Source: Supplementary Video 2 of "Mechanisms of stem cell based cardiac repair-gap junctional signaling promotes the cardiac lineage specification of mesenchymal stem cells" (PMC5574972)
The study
The authors transplant human bone marrow stem cells into infarcted mouse hearts. They also grow such cells in a dish with heart muscle cells (cardiomyocytes) from neonatal mice, to study how the two cell types interact and how a cardiac environment affects the stem cells.

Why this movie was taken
It is part of the in vitro co-culture experiments. Human mesenchymal stem cells transfected with (E)GFP were placed in a layer of mouse cardiomyocytes and followed by time-lapse live imaging. There is one greyscale panel, which appears to be the GFP channel: bright cells are GFP-expressing stem cells, with brightness reflecting the amount of GFP. The cardiomyocytes carry no stated label, so they may be invisible or only faint. GFP here marks cell identity and shape; it does not report calcium or differentiation. No drug or knockdown is mentioned. Frame interval and total duration are not stated, and no clock or scale bar is visible in the frames supplied.

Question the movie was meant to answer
How do the labelled stem cells behave over time among cardiomyocytes, and does their shape or position change?

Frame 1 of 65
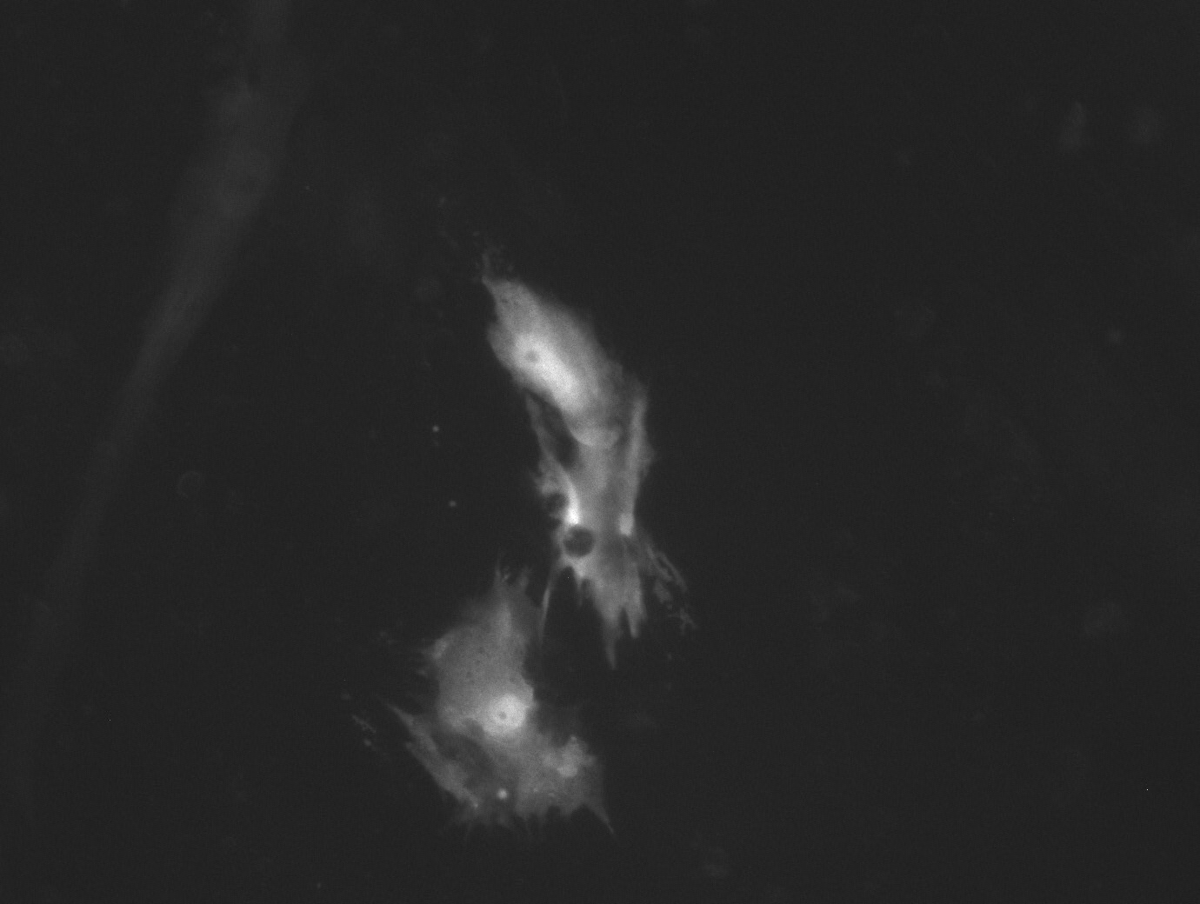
Human mesenchymal stem cells are sharing a dish with neonatal mouse cardiomyocytes, and the movie follows whether they move, reshape or contact one another in that setting. Stem cells of this type normally crawl by pushing out actin-driven lamellae, gripping the substrate through integrin adhesions, and pulling the rear in with myosin. Cardiomyocytes could influence this through secreted factors, direct contact or the tug of their beating. Very faint unlabelled outlines surround the stem cells, including one with an oval nucleus next to the dim cell, but nothing identifies them as cardiomyocytes, and a single frame cannot show beating.

At the start the transfected cells are attached and well spread. Soluble GFP fills cytoplasm and nucleus, so the nuclear region, where the cell is also thickest, shines most, with a nucleolus as a dark spot inside. The lower cell is broad and flat with a spiked margin; the upper one is elongated, and its lower part may be a second, overlapping cell. Their tapered points, and the fine strands and specks just beyond their edges, look like retraction fibres and membrane left on the substrate, suggesting recent movement. A thin process from the upper group reaches the very thin margin of the lower cell, though whether the membranes touch is unclear. The round GFP-free hole in the upper group could be a vacuole or an unlabelled object pressing on it. A long, much dimmer cell lies apart, probably a weak expresser.

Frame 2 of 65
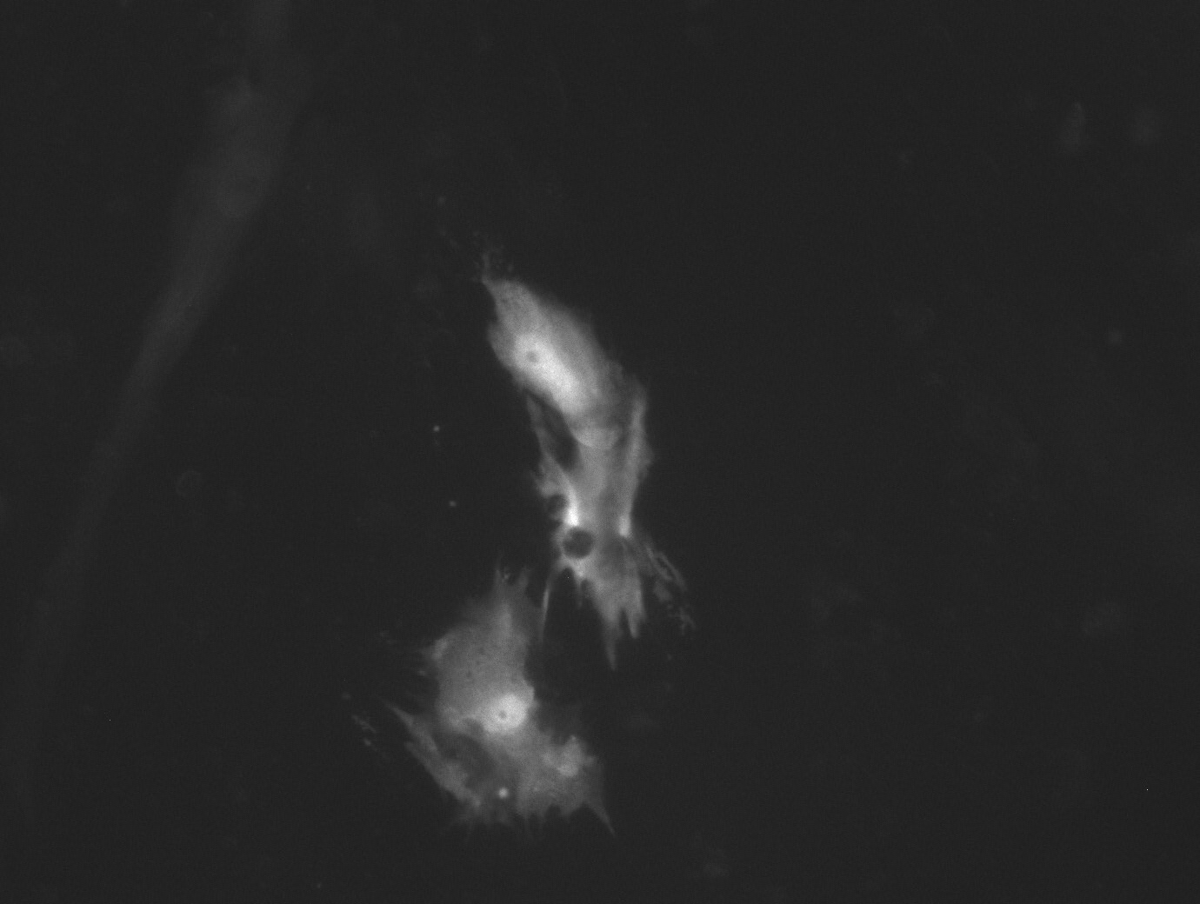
Both groups of stem cells are being pulled while their edges stay anchored. Within one interval the middle of the upper group shifts toward the lower cell, carrying its round hole by about a twenty-fifth of the hole's diameter, and the lower end of its outer strip moves inward and looks slimmer. The central part of the lower cell, with its nucleus, shifts the opposite way, so the two groups draw slightly together. The upper group's tapered tips and the strands beyond its lower edge scarcely move, and the thin process is carried along with the upper group.

Such a change within a single interval, with both groups converging and their ends fixed, is unlike crawling, which would advance one edge and release another. A contraction is more likely: either the stem cells' own actomyosin shortening, or a tug from an unlabelled neighbour, such as a beating cardiomyocyte. One step cannot tell whether it will reverse.

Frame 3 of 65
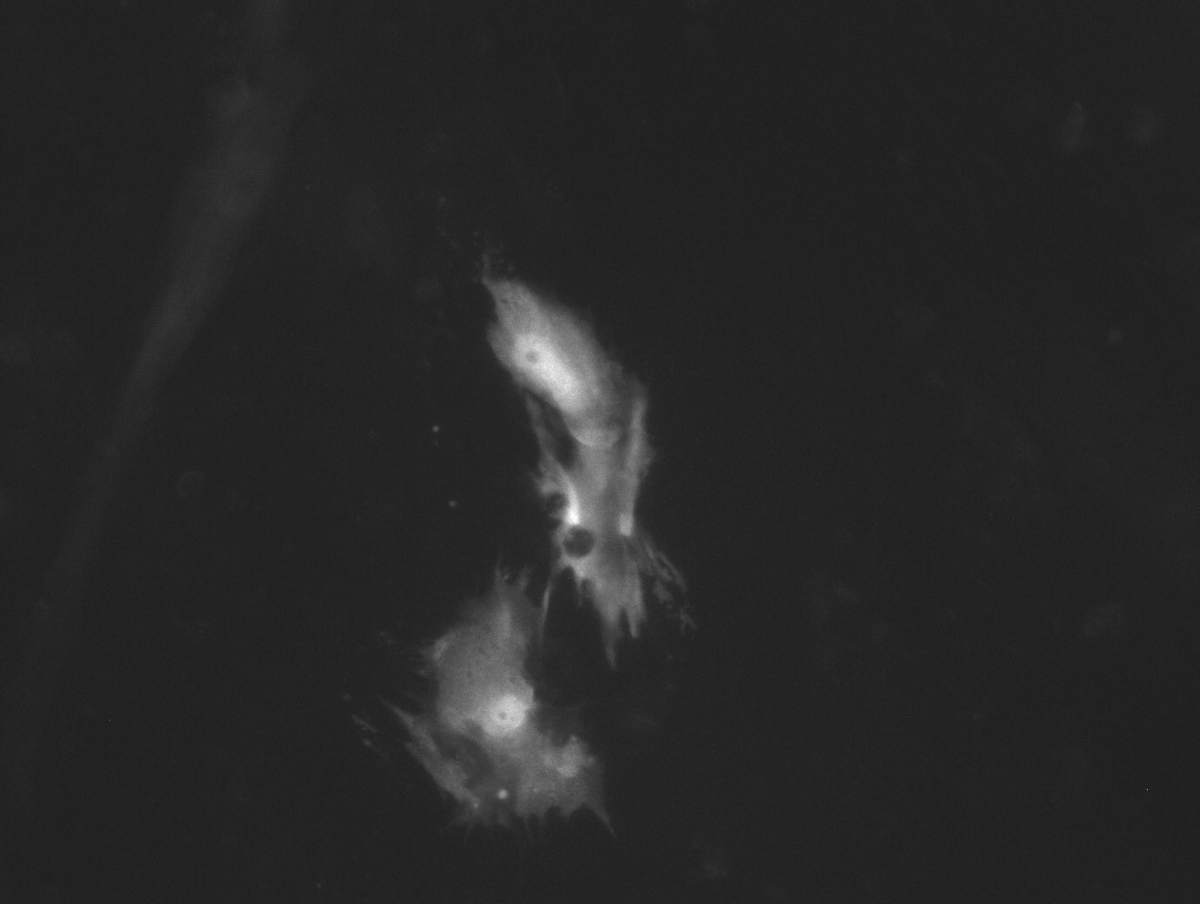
The pull reverses at once. The middle of the upper group moves back, the lower end of the outer strip returns outward and looks short and blunt again, and the lower cell's nucleus moves back the other way. The shift at frame 2 was therefore a brief excursion of attached cells, with the tissue springing back between adhesions that did not slip. The spikes on the lower cell's upper margin show no separate growth or withdrawal.

Beside the persistent round hole, the upper group's margin also curves around a smaller, rounded GFP-poor area, already present in the first frames. Because this one sits at the cell's edge, it suggests that unlabelled round objects, perhaps rounded cells or debris, are indenting the stem cell or being wrapped by it. This modestly favours an external object over a vacuole for the larger hole too, though GFP alone cannot identify either.

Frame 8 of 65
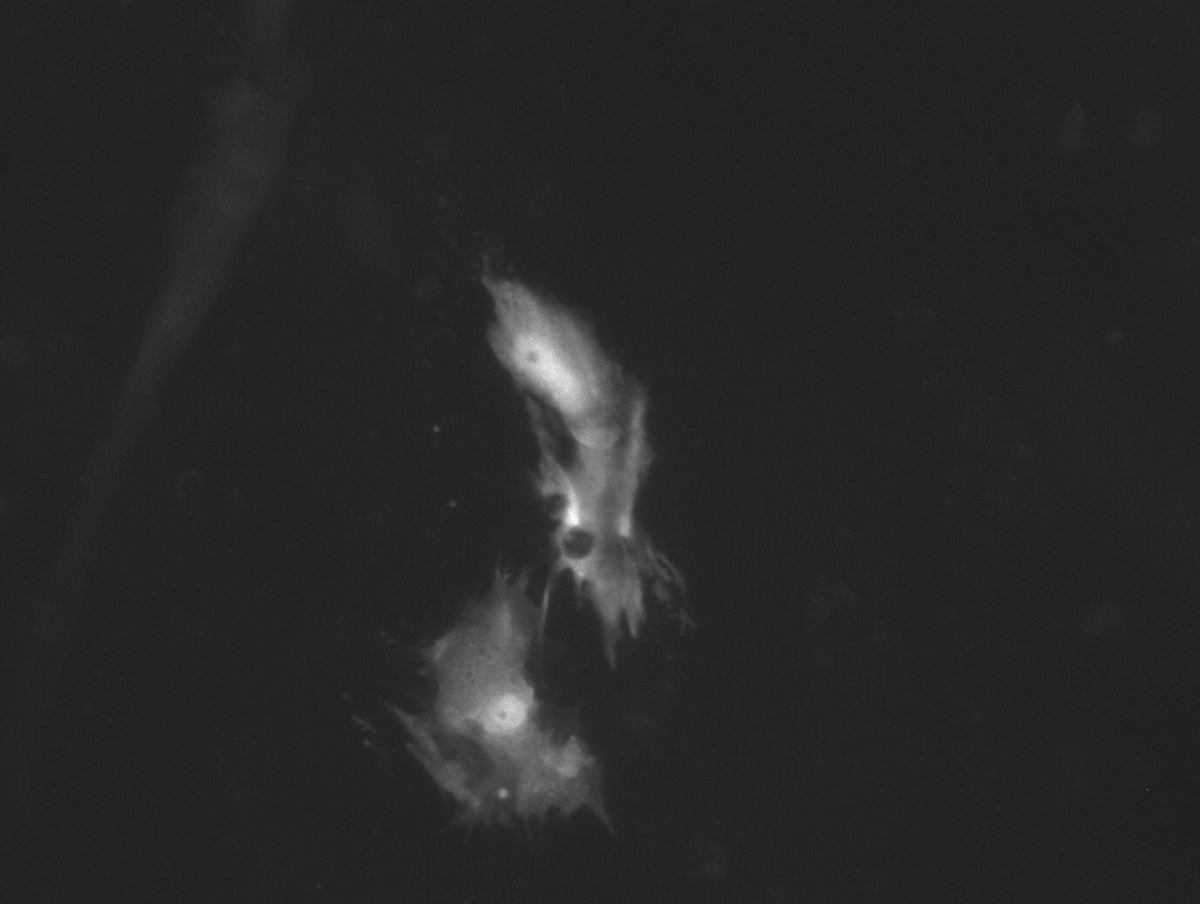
The stem cells keep twitching in place. Over these five intervals the middle of the upper group shifts part-way toward the lower cell around frames 4 and 5, returns at frame 6, and is clearly displaced again at frame 8, with the outer strip's end moved inward. Each time the lower cell's nucleus moves the opposite way. Repetition makes a chance disturbance unlikely, and the uneven spacing may mean that the camera catches different phases of a faster cycle.

A bright speck on the dish just beyond the upper group's side moves toward the group in step with it, while a second speck a little further down stays still. The force therefore also reaches material outside the GFP-filled cytoplasm, as expected if an unlabelled contracting cell, or matrix attached to one, lies there. The stem cells could also be dragging the speck themselves.

The tapered tips and the strands beyond the lower edge hold, which supports retraction fibres or deposited membrane firmly stuck to the substrate. The hole moves with the cell and keeps its size.

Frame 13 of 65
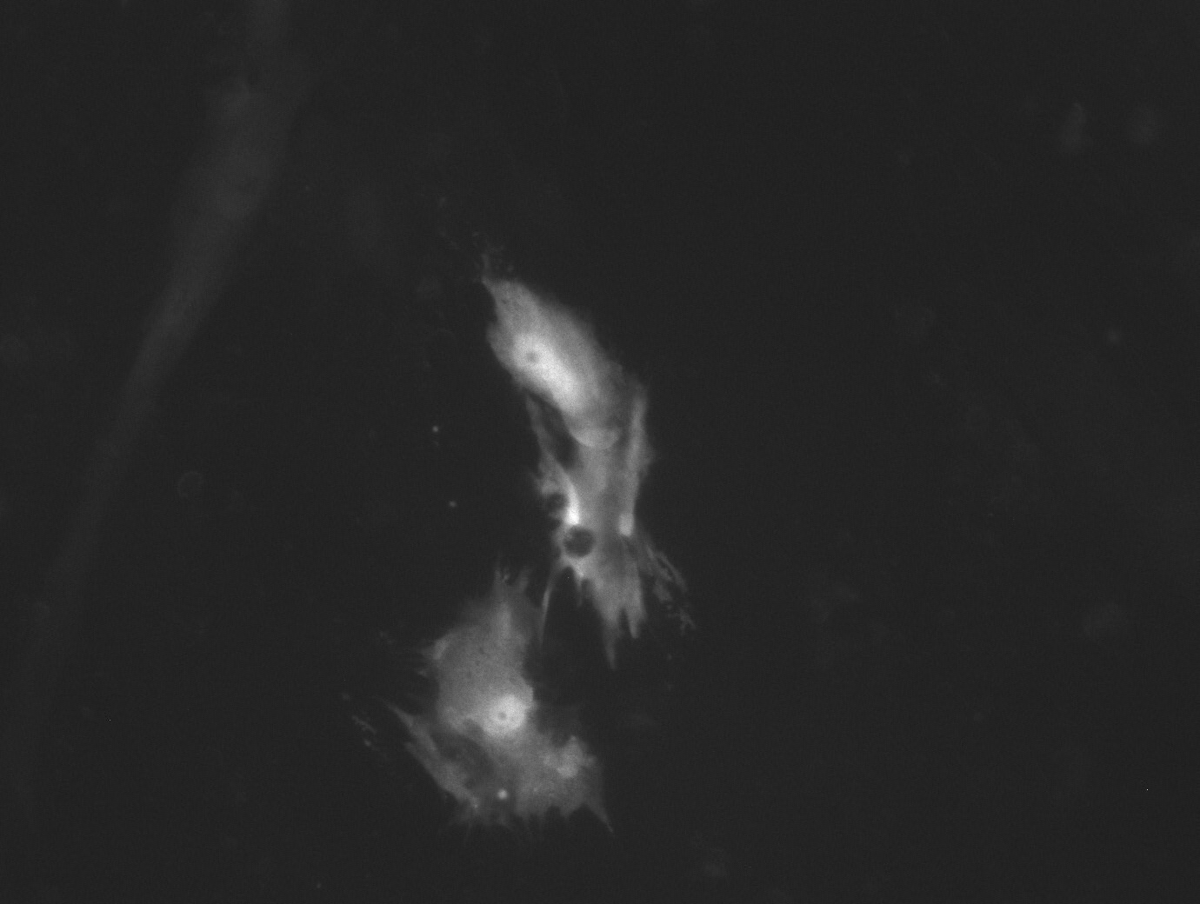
The upper group is pulled again at frame 10, then rests for three frames, 11 to 13. In this resting state the lower end of the outer strip is short, broad and further out, which accounts for its fuller look; the slimmer form belongs to the pull. The strip is therefore being moved with the cell, and a focus shift is unlikely, because the lower cell's nucleus moves in the opposite direction at the same moments.

Resting for several frames between brief excursions is how a cell behaves when it is tugged intermittently, not when it sways continuously. No new protrusion appears, and both groups return to the same outline, so their adhesions bear the pulls without slipping.

Steady GFP brightness together with flat, attached shapes also argues that the cells are intact: soluble GFP would be expected to leak from a ruptured cell, and a dividing or dying cell would usually round up.

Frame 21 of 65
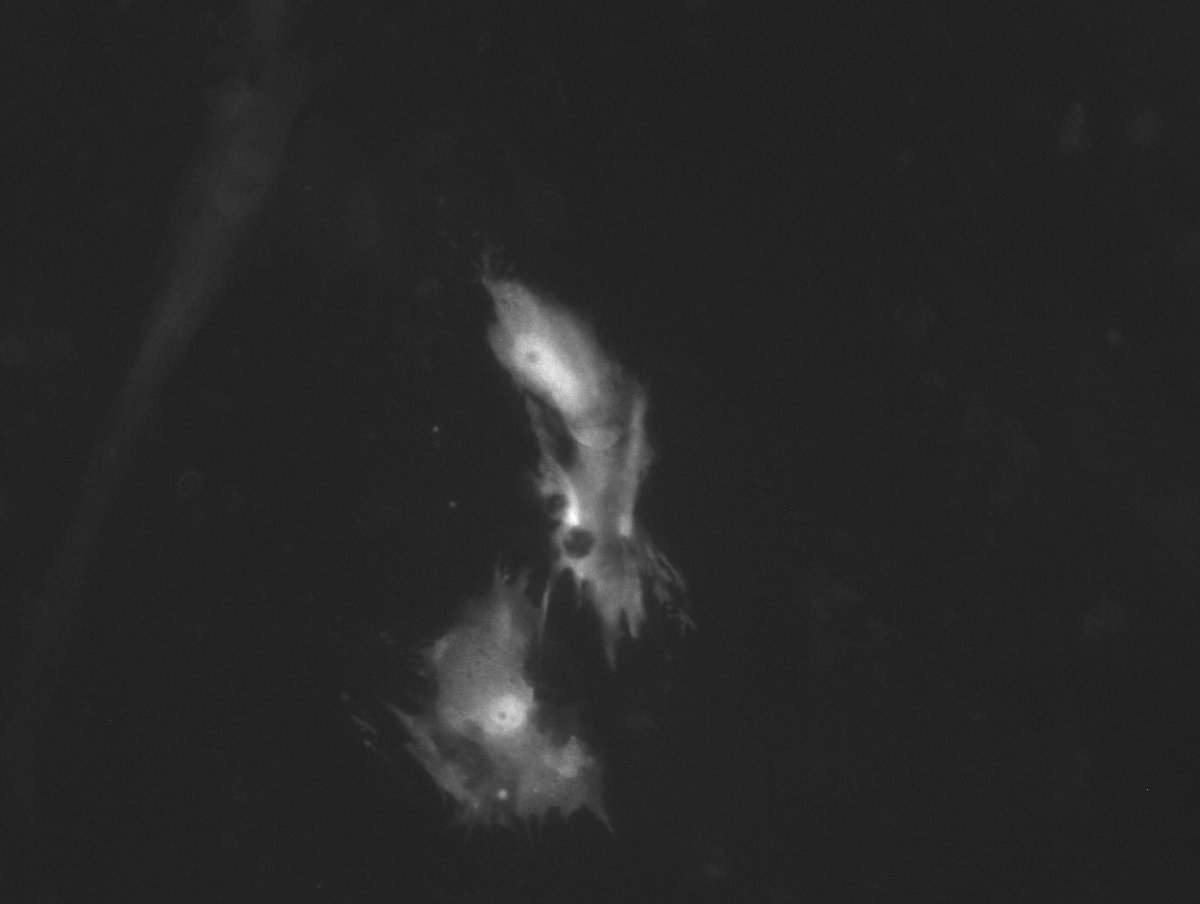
The stem cells are tugged three more times, with the upper group displaced at frames 15, 18 and 20 and back near its resting place at frames 16 and 19. Frame 21 catches it part-way through recoil, so the outer strip's lower end is between its slim and blunt forms. The lower cell's nucleus again moves opposite to the upper group each time, so the two groups draw together and separate repeatedly.

Neither group polarises, divides or rounds up, and the tapered tips, spiked margins and long dim cell show no net displacement. The pulls thus deform the cells elastically and add up to no migration.

The excursions come two to three frames apart here. If they are driven by beating cardiomyocytes, the frames are probably a fraction of a second to seconds apart, and the whole sequence so far would be much too short for crawling to show. Without a known interval that remains an inference.

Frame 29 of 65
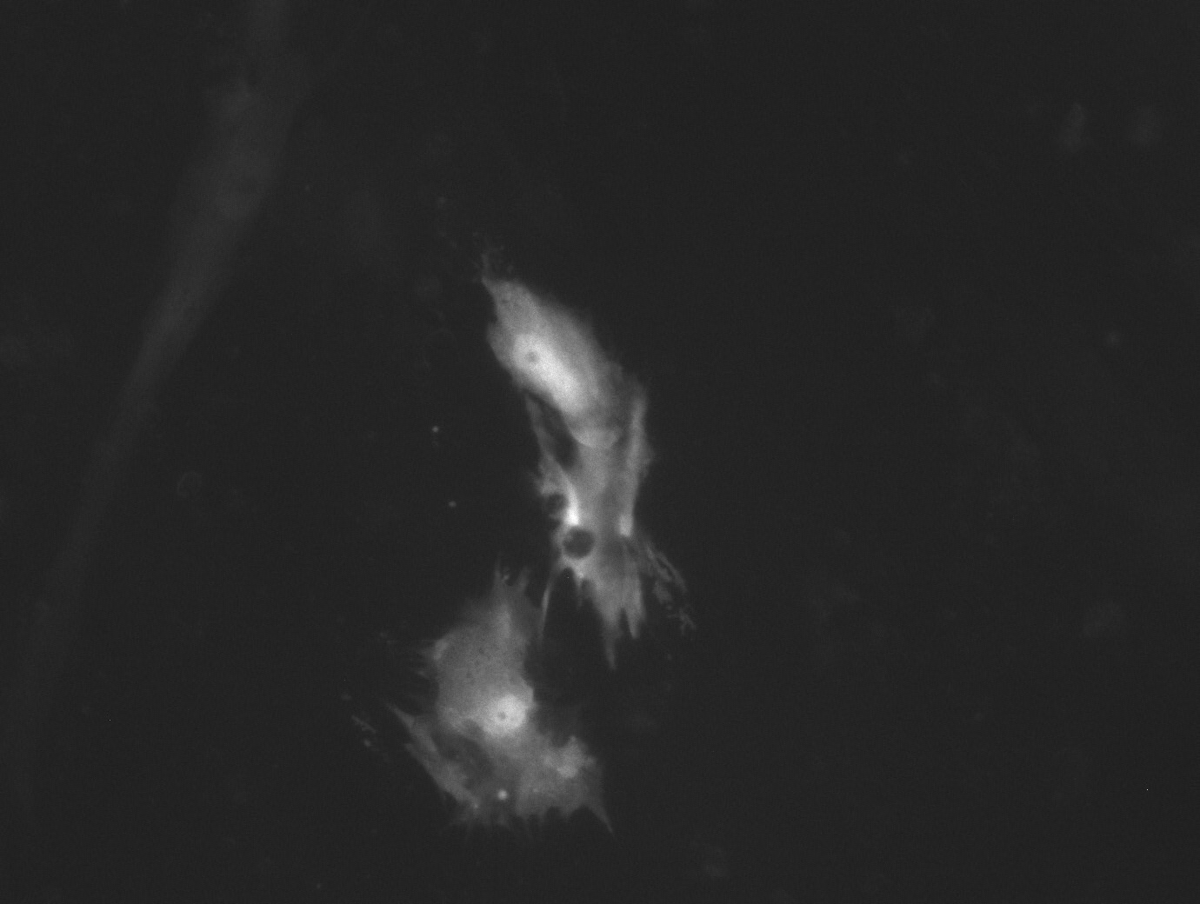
The pulling pauses and then resumes more strongly. The upper group rests for four frames, 22 to 25, then is displaced sharply at frame 26 and again at frame 28, with a return at 27; at frame 29 it is part-way back. The lower cell's nucleus mirrors these shifts. A pause followed by a stronger pull would fit an irregularly beating neighbour, although sampling could produce the same pattern by catching the same phase several times. In other work, spontaneous beating in cultured mouse cardiac cells varies from beat to beat (PMC9541716).

Within the upper group, a curved, sharp-edged border persists where the bright cell body meets the paler lower part. This fits one cell's rounded margin lying over a second cell, although a fold in a single cell could look similar. The border travels with each pull and comes back, so the two parts are moved together and show no sign of separating.

The small bright body in the lower cell also shifts and returns with the rest of that cell. It is probably a trapped aggregate or thickening carried with the cytoplasm, with no separate transport seen.

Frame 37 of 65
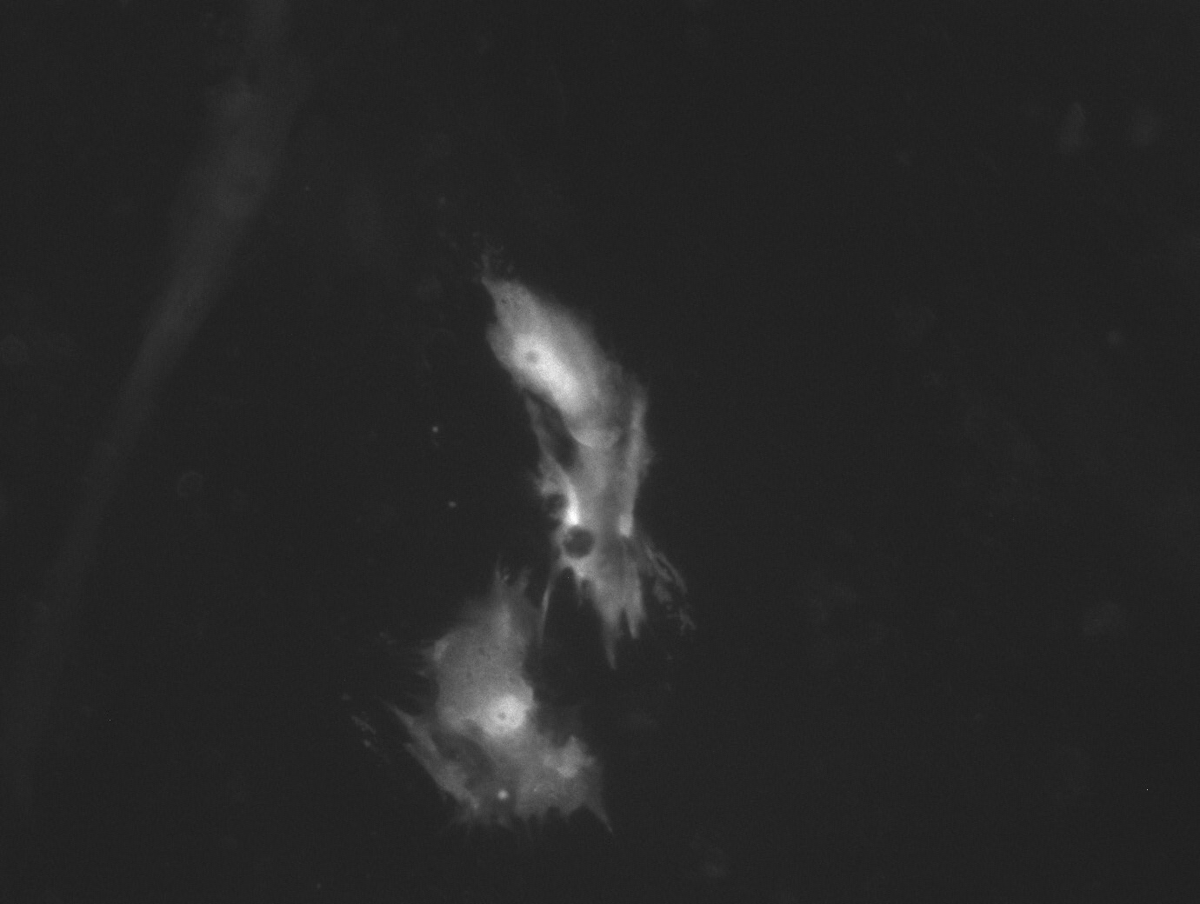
The stem cells are pulled at frames 30, 33 and 35 and are back near rest at frames 34 and 37, again with no lasting protrusion, retraction or rounding. Both nuclei move slightly with each pull: the upper one toward the lower cell, the lower one toward the upper group. Nuclei are tied to the cytoskeleton, so this shows that the strain passes through the cell interior and not only along its edge. Both return, so neither has drifted as it would in a crawling cell.

The long dim cell, well away from both groups, now gives a useful comparison: its upper part shifts toward them at the same frames and returns. Cells that are not visibly connected are thus being moved together, which favours a beating layer of unlabelled cells beneath or between them over independent contraction of one stem cell.

The thin process stays nearly straight while being carried along with the upper group, as expected of a fibre held under tension by an adhesion, or by the lower cell's margin, near its tip.

